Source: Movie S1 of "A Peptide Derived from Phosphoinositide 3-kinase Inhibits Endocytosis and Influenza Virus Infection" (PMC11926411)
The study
The authors examine which part of the lipid kinase PI3K governs where the complex of Ras and PI3K sits in the cell. They compare the wild-type Ras-binding domain (RBD) of PI3K p110γ with altered versions in cultured cells.

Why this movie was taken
It is the wild-type RBD recording; a companion movie shows an RBD lacking part of its sequence. Live Cos-1 cells express H-Ras and the RBD, each fused to one part of the fluorescent protein Venus (VN and VC). The parts fluoresce when Ras and the RBD come together (bimolecular fluorescence complementation, BiFC), so this signal reports the complex. TagRFP-EEA-1 marks early endosomes. Green is presumably BiFC and red TagRFP-EEA-1; the caption does not state the colours. Single panel, spinning-disk confocal. Cells were serum-starved for 4 h, then given 100 ng/ml EGF; the methods say stimulation began at 10 min. The movie has 71 frames; frame interval, the frame of EGF addition and scale are not given.

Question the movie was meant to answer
Where in the cell is the Ras–PI3K RBD complex, and does its distribution, including relative to EEA-1, change during the recording?

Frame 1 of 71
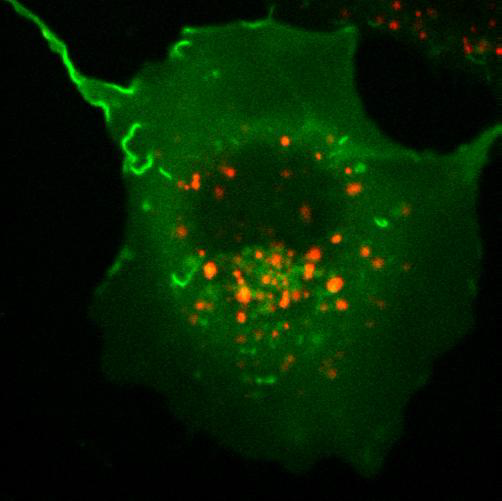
Ras is a lipid-anchored switch on the inner face of the plasma membrane. In the usual pathway, EGF receptors recruit the exchange factor SOS, which loads Ras with GTP. Ras-GTP then binds the RBD of PI3K, helping the kinase make PIP3. H-Ras also cycles through the Golgi and endosomes, so the complex could sit on several membranes. Here the RBD stands in for the whole kinase, and the experiment asks whether it is enough to set where the complex goes after EGF. Because reassembled Venus is essentially irreversible, BiFC can track complexes that formed earlier, and it does not report current Ras activity or PIP3.

This cell is probably still starved and unstimulated, yet it already contains complex. BiFC is strongest along parts of the cell edge, in curved, fold-like membranes and in a long process; a weaker signal fills the cell body and largely spares the nucleus. EEA-1 endosomes crowd beside the nucleus, probably around the microtubule-organizing centre, with others scattered. Fainter BiFC structures lie among them, perhaps Golgi or recycling membranes. A few large endosomes appear to carry both signals, but many show mainly EEA-1, and overlap in crowded areas cannot prove shared membrane. This is the baseline for judging any shift to endosomes.

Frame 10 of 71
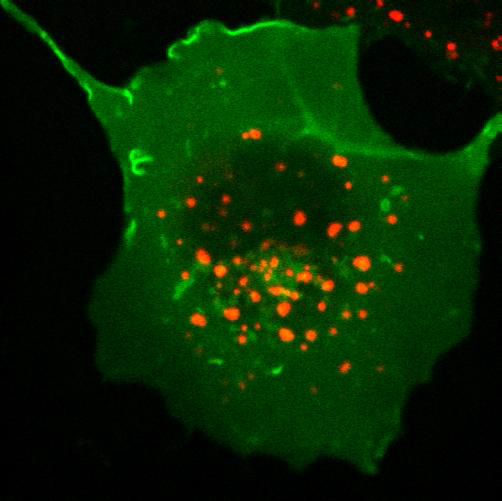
The plasma membrane keeps folding and remodelling, and the Ras-RBD complex stays on it without a sustained move onto early endosomes. BiFC-bearing ruffles lengthen along the upper margin, and the fold at the left edge curls into loops and partly reopens. This is probably actin-driven ruffling. To the right of the nucleus, a BiFC-positive hook gives way to small ring-like profiles without clear EEA-1. They could be ruffles closing into macropinosomes, which carry surface Ras inward before acquiring early-endosome markers, but closure is not resolved.

EEA-1 endosomes shuffle continually and appear more widely spread around the perinuclear cluster, consistent with microtubule-based transport, though a small focus change could contribute. A few small spots carry both signals briefly, while most large endosomes remain EEA-1-dominated. The complex and EEA-1 therefore still mark largely separate compartments. BiFC in the cell body is modestly brighter from early in the interval, which need not mean new complex. None of this can be assigned to EGF, whose addition frame is unknown.

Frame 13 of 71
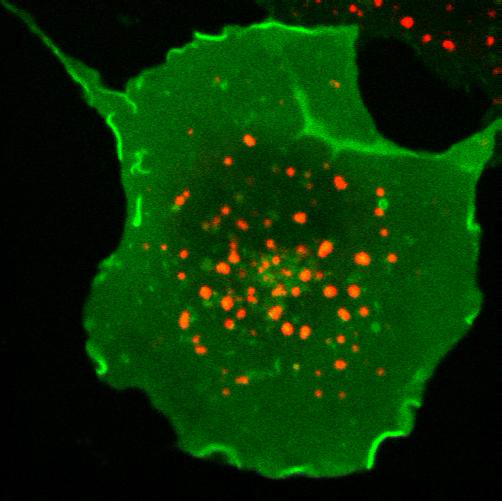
The cell switches abruptly from local ruffling to ruffling around most of its free edge, probably as its response to EGF. The margin is almost quiet at first; then a ruffle rises at the lower right corner, and soon BiFC-bright folds line the lower, left and right edges while the scalloped lower margin fills out and advances. In other cells, EGF receptors drive Ras, PI3K and Rac signalling to Arp2/3-dependent actin assembly, which pushes out lamellipodia and ruffles. This timing would fit EGF addition near frame 11 if frames are a minute apart, but that interval is a guess.

The Ras-RBD complex marks these new folds. Stacked membrane alone would brighten them, so local complex formation is not shown.

Early endosomes have not gained the complex broadly: one small spot carries both signals, while the ring-like BiFC profile beside the nucleus persists between EEA-1 endosomes without clearly acquiring EEA-1.

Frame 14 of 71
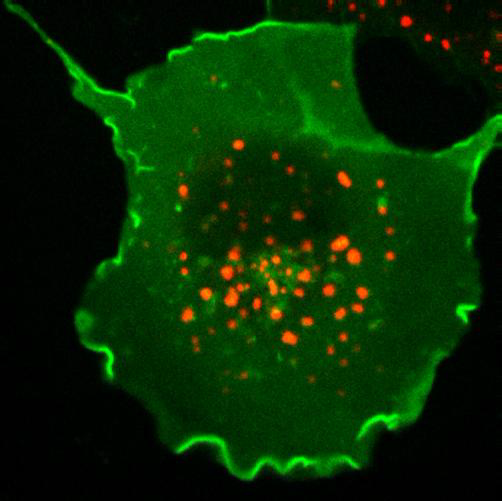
The EGF-like ruffling response is still building, and the Ras-RBD complex remains concentrated in the active plasma membrane. Along the lower margin, separate BiFC-bright folds have become an almost continuous scalloped ruffle with little net advance of the edge. The left edge pushes out a small rounded lobe beside a deeper fold, and the right edge bends into a hook. Continued actin assembly is probably lifting and folding these margins rather than simply spreading the cell.

BiFC dims across the cell body while the folds sharpen, which might suggest complex moving to the edge. However, outlying EEA-1 endosomes fade and the nuclear area looks darker too, so a slightly higher focal plane could explain much of it.

Early endosomes still lack a general gain of complex. Beside the nucleus, an EEA-1 endosome now abuts the BiFC-positive ring-like profile, perhaps docking, but fusion or EEA-1 acquisition is not resolved. Faint BiFC membranes persist within the perinuclear cluster, as before.

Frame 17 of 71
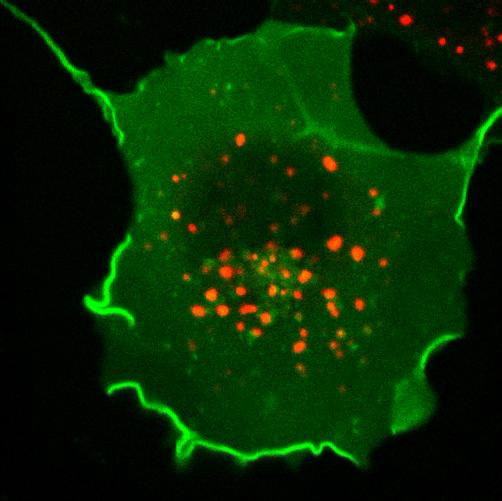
The EGF-like response peaks and continues as rapid cycles of protrusion and folding: BiFC-bright folds at the margin now cover about three times the area they did before the response. Flat lamellae spread from the lower margin, and within about a frame a broad sheet is replaced by one long BiFC-bright ruffle with a small loop where it bends, partway along. The left edge likewise gathers into a forked fold, while the upper margin loses its bright folds, so ruffling becomes less uniform around the cell. Actin probably pushes each sheet out before it lifts and folds back. The loop might trap fluid, but no macropinosome is seen to close.

The first good hint of complex entering early endosomes comes beside the nucleus on its left: a small BiFC spot appears to gain EEA-1 over successive frames. A vesicle carrying surface-derived complex may be recruiting EEA-1, though chance overlap or docking remains possible. A few other small mixed spots appear below the perinuclear cluster, but most large endosomes remain EEA-1-dominated and the ruffles still hold the strongest BiFC.

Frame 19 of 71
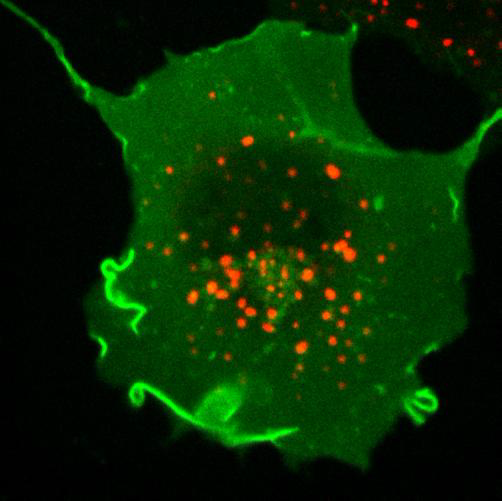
The cell is pulling its EGF-like ruffles inward and folding them back over its surface, and the Ras-RBD complex goes with them. The left and lower folds now lie inside the margin, with dim, flat lamella beyond them. A broad BiFC-bright flap abruptly falls back over the lower cell body, while the lower-right lobe crumples into tight loops. Continued actin assembly, retrograde flow and myosin pulling probably drive this. Such curls can close into macropinosomes, but none is seen to detach.

Beside the nucleus, the ring-like BiFC profile has shrunk to a compact patch and its EEA-1 neighbours have moved off, which weakens the earlier docking idea. The mixed spot on the nucleus's left appears to move toward the perinuclear cluster and become EEA-1-dominated. If it is the same vesicle, it may be maturing while losing or diluting complex. Small BiFC structures lacking EEA-1 dot the lower cytoplasm, perhaps membrane from the ruffles, but early endosomes overall still gain little complex.

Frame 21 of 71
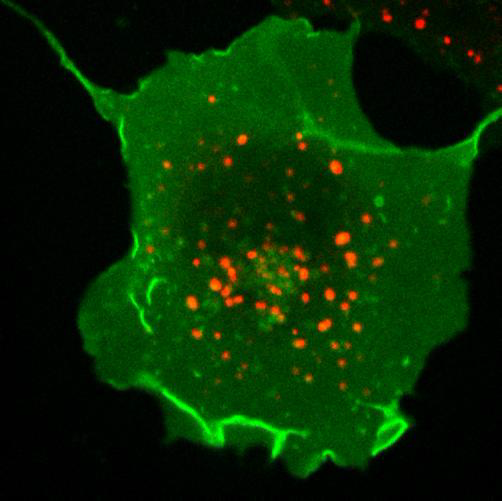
The left margin completes a cycle of folding and respreading, and the Ras-RBD complex stays with the membrane throughout. The forked fold first collapses inward into a broad BiFC-bright sheet. One frame later only two short curved ridges and a scatter of small BiFC spots remain, while the lobe beyond has advanced as a smooth, rounded lamella. Renewed actin assembly at the edge probably drives that advance as older ruffles flatten behind it. The spots lack clear EEA-1; they may be newly internalised vesicles or just remnants of the fold.

The lower ruffle's curled end closes into a loop, then opens or disappears without a vesicle seen to leave. The lower-right ruffle forms a new closed-looking loop, a possible macropinocytic cup still at the edge.

Beside the nucleus, the compact BiFC patch looks rounded again, so its earlier shrinkage may have been a change of shape or orientation. It still lacks EEA-1, and early endosomes, though moving, show no general gain of complex.

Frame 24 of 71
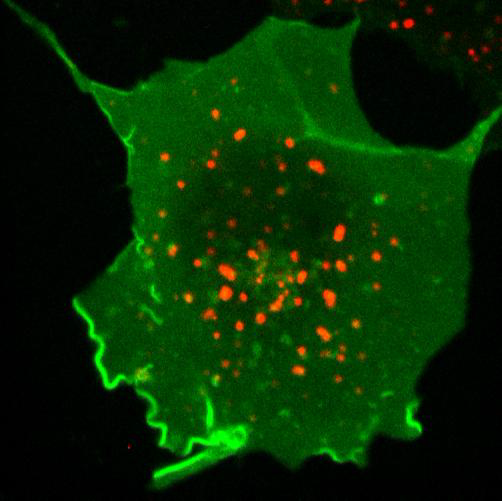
Complex now appears to enter early endosomes from the ruffling membrane, the clearest case so far. As the lower fold pulls away from the lower-left margin, a BiFC patch is left at its former end. It stays just inside the edge for two frames, then carries EEA-1 as well. This suggests a ruffle-derived vesicle, perhaps a macropinosome, recruiting EEA-1, as Rab5 and PI3P drive in other cells. Its closure is not resolved, and an endosome could simply have docked. A few other small mixed spots lie inward of the left and lower margins, and the rounded patch beside the nucleus now has a small EEA-1 spot against its side.

Ruffling continues: a new wave begins on the left edge and runs down it as the lower-left lamella fills the gap. The lower fold crumples into a compact knot, then rapidly throws out a long flap. These folds still hold the strongest BiFC, and most large endosomes remain EEA-1-dominated, so any transfer involves only a few vesicles.

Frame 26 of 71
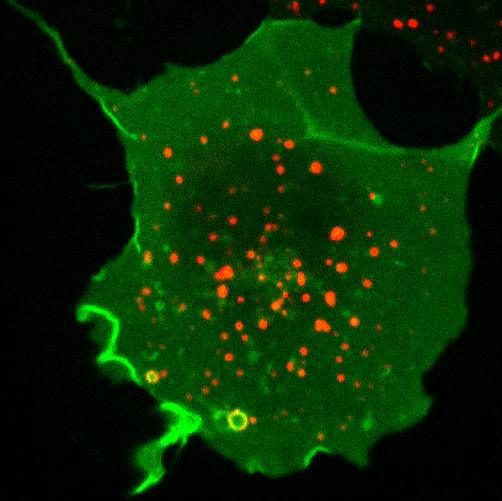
Macropinosomes are now forming from the ruffles and becoming EEA-1-positive while still carrying the Ras-RBD complex. The small loop at the inner end of the lower ruffle, which had BiFC only, is one frame later a hollow ring with both signals, still touching the ruffle. By the next frame the ruffle has drawn away and the ring stays behind inside the cell, so it has very probably sealed and detached.

The mixed patch near the lower-left edge also resolves into a smaller hollow ring. EEA-1 lines the whole circumference of both, which weakens the docking explanation offered earlier. More likely, Rab5 and PI3P on the new vesicle recruit EEA-1, as in other cells, though the small endosomes now beside each ring might also fuse and contribute.

Complex carried in from the surface would explain the BiFC without new binding. The older large endosomes remain EEA-1-dominated, so the complex appears to reach early endosomes mainly through these new vesicles.

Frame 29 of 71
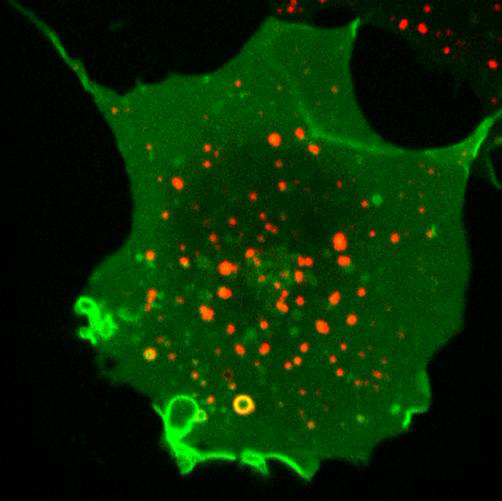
The two new macropinosomes are maturing into early endosomes while keeping their Ras-RBD complex. Both now lie deeper in the cytoplasm. The larger one's EEA-1 rim strengthens and its lumen narrows slightly, probably as it loses fluid and membrane; a small EEA-1 endosome beside it comes to lie against its rim, so fusion may add to EEA-1 recruitment from the cytosol. The smaller one's lumen has nearly disappeared from view. BiFC persists on both, as expected if complex is carried in and stays assembled.

The cell is also preparing more uptake. The lower-left flap narrows into a double-walled hairpin, then rounds into a large BiFC-bright cup still joined to the marginal ruffle. It lacks EEA-1, fitting membrane that has not sealed, whereas a tiny ring against its side shows faint EEA-1. The left fold crumples into loops as a new ruffle spreads along the lower margin.

Not every new compartment carries complex. A small dark-lumened vesicle between the two macropinosomes gains an EEA-1 rim with no BiFC above the surrounding cytoplasm, and a dark vacuole, or a gap in the thin lamella, opens near the left edge with neither signal on its rim. Complex may therefore enter mainly with ruffle membrane.

Beside the nucleus, the EEA-1 spot has left the rounded BiFC patch, again arguing against fusion. Most older endosomes remain EEA-1-dominated.

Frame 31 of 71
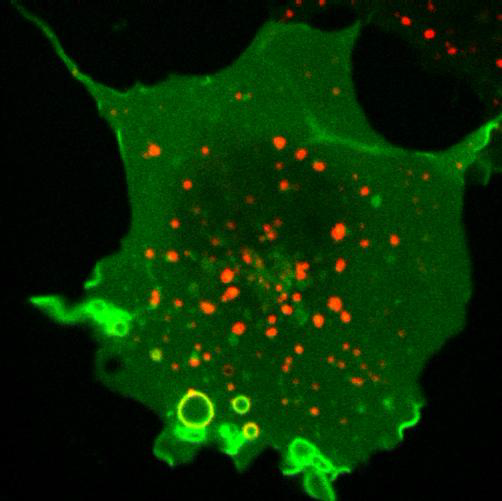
The cell has very probably sealed the large cup into a macropinosome, and EEA-1 recruitment follows quickly. The cup first rounds into a BiFC ring still touching the ruffle, with a faint EEA-1 rim and EEA-1 endosomes at its inner side. One frame later EEA-1 lines its whole rim more strongly, with a spot still attached. This even coat fits recruitment from the cytosol, perhaps helped by endosome fusion. A smaller BiFC ring also appears inside the lower margin and gains EEA-1 one frame later.

Meanwhile the two older macropinosomes lose much of their EEA-1 while keeping the Ras-RBD complex, so the earlier strengthening was transient. The larger one stays in place and keeps its size as its EEA-1 rim falls to less than half within one frame, so this is a real loss of coat and not a mix-up with the smaller new ring. In other cells, macropinosomes pass from Rab5, PI3P and EEA-1 to Rab7 (PMC4973667), and falling Rab5 and PI3P could end the stage here. BiFC persistence need not mean continued Ras activity.

Ruffling continues: the left fold, which holds small loops with at most a trace of EEA-1, throws out a long flap, and the lower margin breaks into separate folds. Most older endosomes remain EEA-1-dominated.

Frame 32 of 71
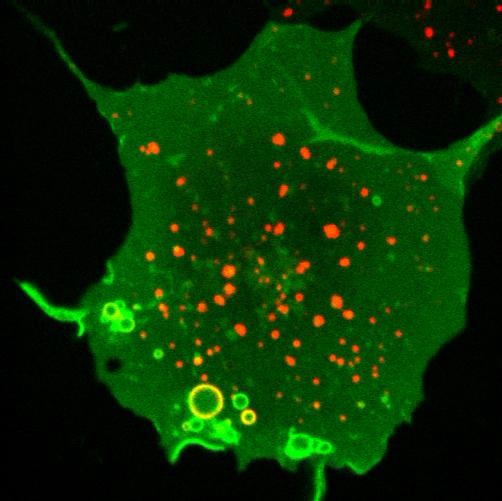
The large macropinosome is now clearly free of the plasma membrane, which strengthens the reading that it had sealed. It moves inward from the ruffle as its rim gains EEA-1, and the EEA-1 spot once attached to it now lies apart, so that endosome need not have fused. The small new vesicle nearby also gains EEA-1.

The two older macropinosomes go the other way, becoming almost pure BiFC rings. The Ras-RBD complex therefore outlasts this bout of EEA-1, which probably ends as Rab5 and PI3P fall.

The left fold resolves into a cluster of rings inside the margin while its flap stays outside. One ring shows clear EEA-1 and its neighbour a fainter rim, so both have probably sealed. Small rings also appear beneath the large macropinosome, one with faint EEA-1. The lower-right loops still lack it and may remain open. Most older endosomes stay EEA-1-dominated.

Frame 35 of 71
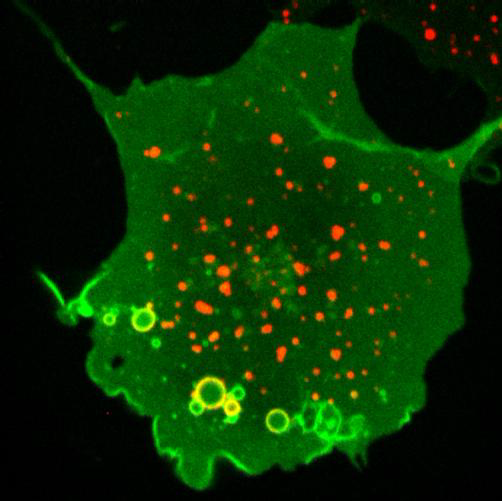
The cell repeats the macropinosome cycle at the lower-right ruffle. A loop there, still attached and carrying BiFC only, rounds into a ring as its flap folds back. It then shows a first trace of EEA-1 while still touching the ruffle; one frame later it stands clear, with EEA-1 around its rim. Having now recurred at several sites, the order of ruffle, closure, then EEA-1 recruitment supports surface Ras-RBD complex being carried into early endosomes. The loops left behind still lack EEA-1 and may be open.

On the left, rings in the cluster gain EEA-1 and move inward. Two touching rings are then replaced by one larger ring with an EEA-1 spot attached, and a smaller ring appears farther out. The larger ring has about as much surface as the two together, so fusion is likely, though not directly resolved.

The large macropinosome keeps both signals and loses about a tenth of its diameter, while smaller vesicles gather against it, perhaps tethering before fusion. One of these gains a weak EEA-1 rim, but two remain mainly BiFC-positive, so contact has not mixed their membranes. Most older endosomes remain EEA-1-dominated.

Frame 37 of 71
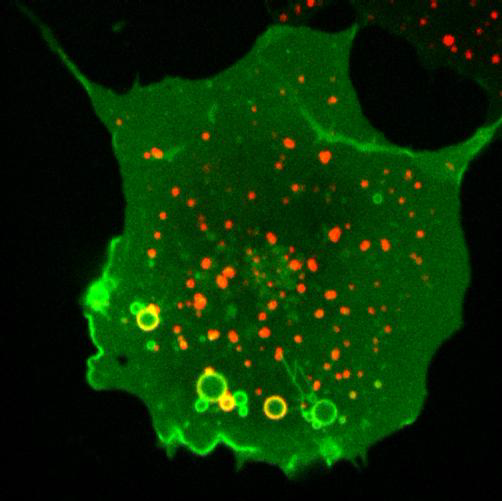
The cell now shows several stages of macropinosome maturation at once. The newest compartment comes from the lower-right loops left behind earlier: irregular and ruffle-linked at first, they give way to one round BiFC ring standing clear of the margin. It still lacks EEA-1, so it has probably just sealed. The ring released there earlier shrinks as its EEA-1 strengthens, while the largest macropinosome's rim loses EEA-1, leaving a bright EEA-1 spot attached. The small vesicle beneath it also loses its weak EEA-1 rim. On the left, a small ring goes from both signals to mainly BiFC, then comes to lie against its larger EEA-1-positive neighbour. The Ras-RBD complex outlasts EEA-1 on each of these.

The loss need not be final. The larger of the first two macropinosomes, now lying against the group at the largest one and free of EEA-1 for several frames, regains a faint complete EEA-1 rim for one frame and loses it again.

A thin BiFC tubule also runs from the new ring's cluster toward the nucleus and persists as at least two strands. It could be membrane drawn out along microtubules, perhaps for recycling, but its origin is unresolved.

The left flap collapses into a dense knot as a new ruffle forms below it, so surface remodelling continues. Most older endosomes remain EEA-1-dominated.

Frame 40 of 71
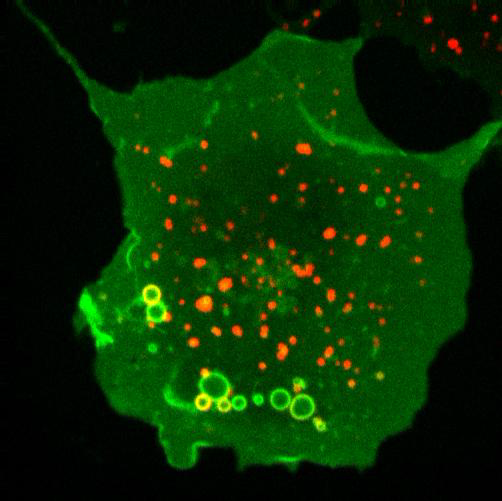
The newest lower-right macropinosome passes through a whole EEA-1 bout here: its rim starts to gain EEA-1, peaks one frame later, then falls by about half while the Ras-RBD complex stays. Its older neighbour loses EEA-1 about a frame earlier, and the two end up touching. Each vesicle keeps its own timing, probably set by local Rab5 and PI3P.

The coat can also come back, so a bout is not a single one-way stage. The small vesicle under the largest macropinosome, which had lost its earlier weak EEA-1, becomes strongly EEA-1-positive. The larger of the first two macropinosomes, long free of EEA-1 apart from one faint return, is coated again for one frame and then fades. The largest itself becomes mainly BiFC-positive, with EEA-1 just beginning to reappear on part of its rim. Different coats on touching vesicles show that contact has not merged them.

On the left, two small BiFC-bright rings line up beside the larger one and are replaced by a single EEA-1-positive ring, so fusion is likely though unresolved; the larger ring loses EEA-1.

Thin BiFC tubules come and go near several rings, possibly removing membrane. The left edge throws out a broad flap that collapses within a frame, so ruffling continues.

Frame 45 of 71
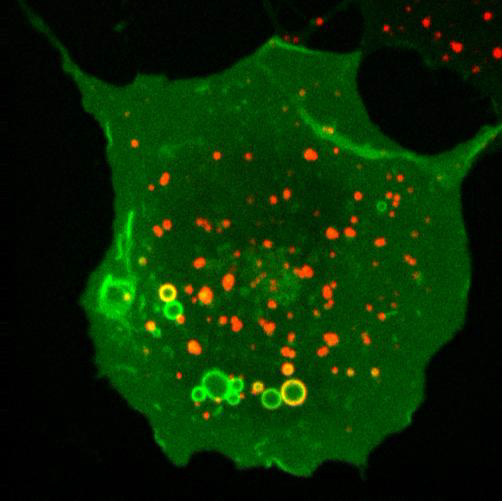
Macropinosomes re-enter the EEA-1 state repeatedly. The right-hand ring of the lower-right pair had just lost EEA-1. Small vesicles carrying both signals then press against it for two frames, and its whole rim becomes strongly EEA-1-positive again and stays so, while its touching neighbour remains mainly BiFC-positive. In other cells, contact with an EEA-1 endosome can trigger a younger endosome to acquire EEA-1, with or without fusion (PMC10397212). Either route could work here; merging is not resolved.

The largest macropinosome does the same more weakly: a thin EEA-1 coat covers its entire rim for one frame, is gone the next, and returns for one frame three frames later. Its neighbours do not brighten with it, so this is not a focus or exposure flicker. EEA-1 endosomes touch it in the blank frames too, so contact alone does not explain the timing; cycling Rab5 or PI3P is a guess.

Two small vesicles beneath it lose EEA-1, with a faint return for one frame, another nearby gains it, and the upper ring on the left keeps it throughout. The Ras-RBD complex persists on all of them.

A long BiFC tubule reaches from the left pair toward the cell centre for two frames, perhaps drawn along a microtubule. Ruffling is now strongest at the left edge, where the knot unfolds, sweeps into a cup and becomes a large ring-like fold; sealing is not shown.

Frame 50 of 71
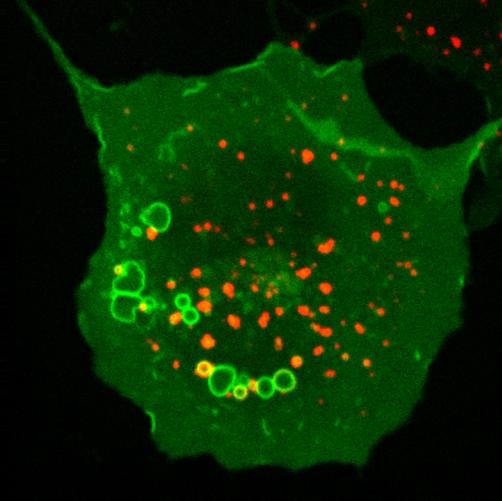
The cell converts its last big left-edge folds into large internal compartments. The straight fold curls into a loop, becomes two-lobed, then rounds up inside the margin; the cup below resolves into two irregular rings pressed along a shared wall. Their rims carry Ras-RBD complex but not EEA-1, although EEA-1 spots sit against them, so they are probably newly sealed or still closing. The left and lower margins are left smoother, suggesting that ruffling there is waning.

The re-acquired EEA-1 on the lower-right ring proves temporary too, fading over about two frames, with only a faint trace returning. The upper ring of the left pair also loses EEA-1, and the largest macropinosome shows one more faint, one-frame coat. Meanwhile the small ring beside the largest regains EEA-1, having lost it earlier, and this time becomes strongly and steadily EEA-1-positive as its lumen narrows; another beneath regains it late. EEA-1 thus comes and goes repeatedly, probably with local Rab5 and PI3P, while BiFC persists. Touching neighbours still differ, so contact alone does not share the coat. Most older endosomes remain EEA-1-dominated.

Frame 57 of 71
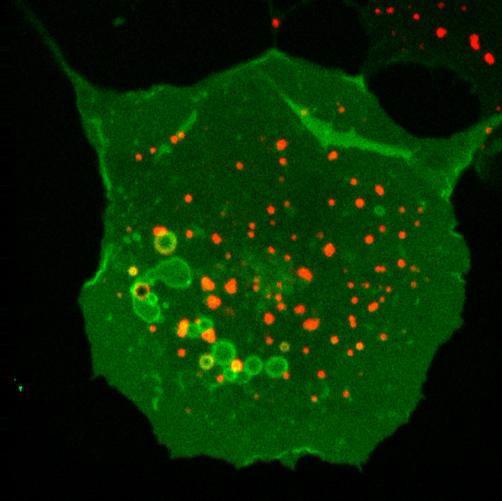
The upper of the new left-hand compartments now shows that it has sealed: it rounds up, its rim begins gaining EEA-1 by the second or third frame and stays EEA-1-positive, with an EEA-1 endosome against it. The irregular pair below has not followed. Its shared wall drops out of view for one frame, then the two members separate and move inward, the upper one stretching into a sausage and then a lobed sac. Neither rim gains EEA-1, so sealing remains uncertain. Between them a dark-lumened vesicle appears and then acquires an EEA-1-rich rim with comparatively little BiFC, a second case of an EEA-1-positive vacuole carrying little complex.

The older macropinosomes keep cycling. The largest gains an EEA-1 coat around its whole rim, loses it over two frames, and gains a weaker one about four frames after the first. The small ring beside it passes its EEA-1 peak and fades, and the vesicle beneath loses EEA-1. The largest also shrinks by about a sixth in diameter, probably by losing fluid and membrane. BiFC persists on all of them, although several rims look dimmer by the end; bleaching or focus could contribute. Only short folds remain at the margin, so new uptake has probably slowed while internal sorting continues.

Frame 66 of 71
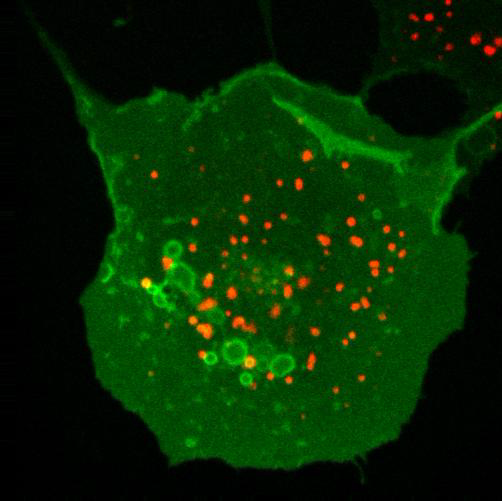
The late macropinosomes are leaving the EEA-1 state, and again the Ras-RBD complex outlasts it. The upper left-hand ring loses EEA-1 from its rim within two frames, keeping only a spot that sits between it and its neighbour. The dark-lumened vesicle loses its EEA-1 coat abruptly. The small ring beside the largest macropinosome fades more slowly, recovers for one frame together with a last faint, patchy coat on the largest, and is then mainly BiFC-positive; neither is coated again in this interval. Falling Rab5 and PI3P could explain all of these.

The lobed sac rounds up well inside the cell without any visible EEA-1 coat. It has probably sealed, so missing EEA-1 is weaker evidence for an open cup than I suggested. Its irregular partner gives way to a chain of small rings and short extensions, probably by membrane remodelling or fission. A thin BiFC tubule briefly runs from near the sac toward the lower cluster.

Small folds and loops return along the left edge and a fold forms on the right, so surface activity is reduced but not finished. Most older endosomes remain EEA-1-dominated.

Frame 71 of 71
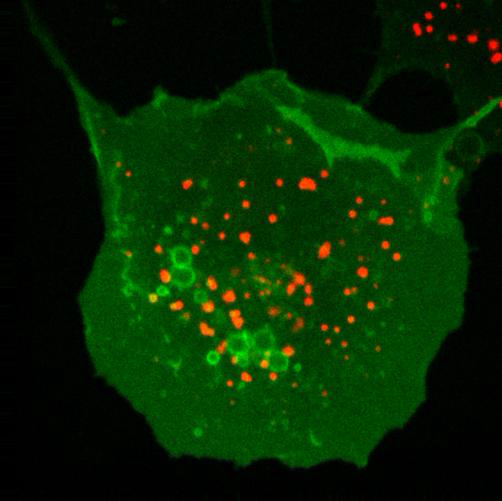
The movie ends with the large macropinosomes past their EEA-1 bouts, gathered deep in the cell and still carrying the Ras-RBD complex. The sac rounds up and presses against the upper left-hand ring, yet a wall still separates them, so they look tethered rather than fused. An EEA-1 endosome sits at their junction and then beside it without coating either rim. The lower rings crowd together too, with EEA-1 mainly in adjacent spots.

EEA-1 recruitment has not ended everywhere: in the chain near the left edge, a small ring shows EEA-1 for about two frames, then appears mainly BiFC-positive beside a vesicle that keeps both signals. Brief folds rise and vanish at the lower margin, so ruffling is low but not over.

Overall, complex moves from ruffles into macropinosomes that recruit EEA-1 in one or more short bouts, while most older endosomes gain little. Stable BiFC and H-Ras's own membrane anchor could contribute, so this wild-type recording alone cannot isolate the RBD's role.

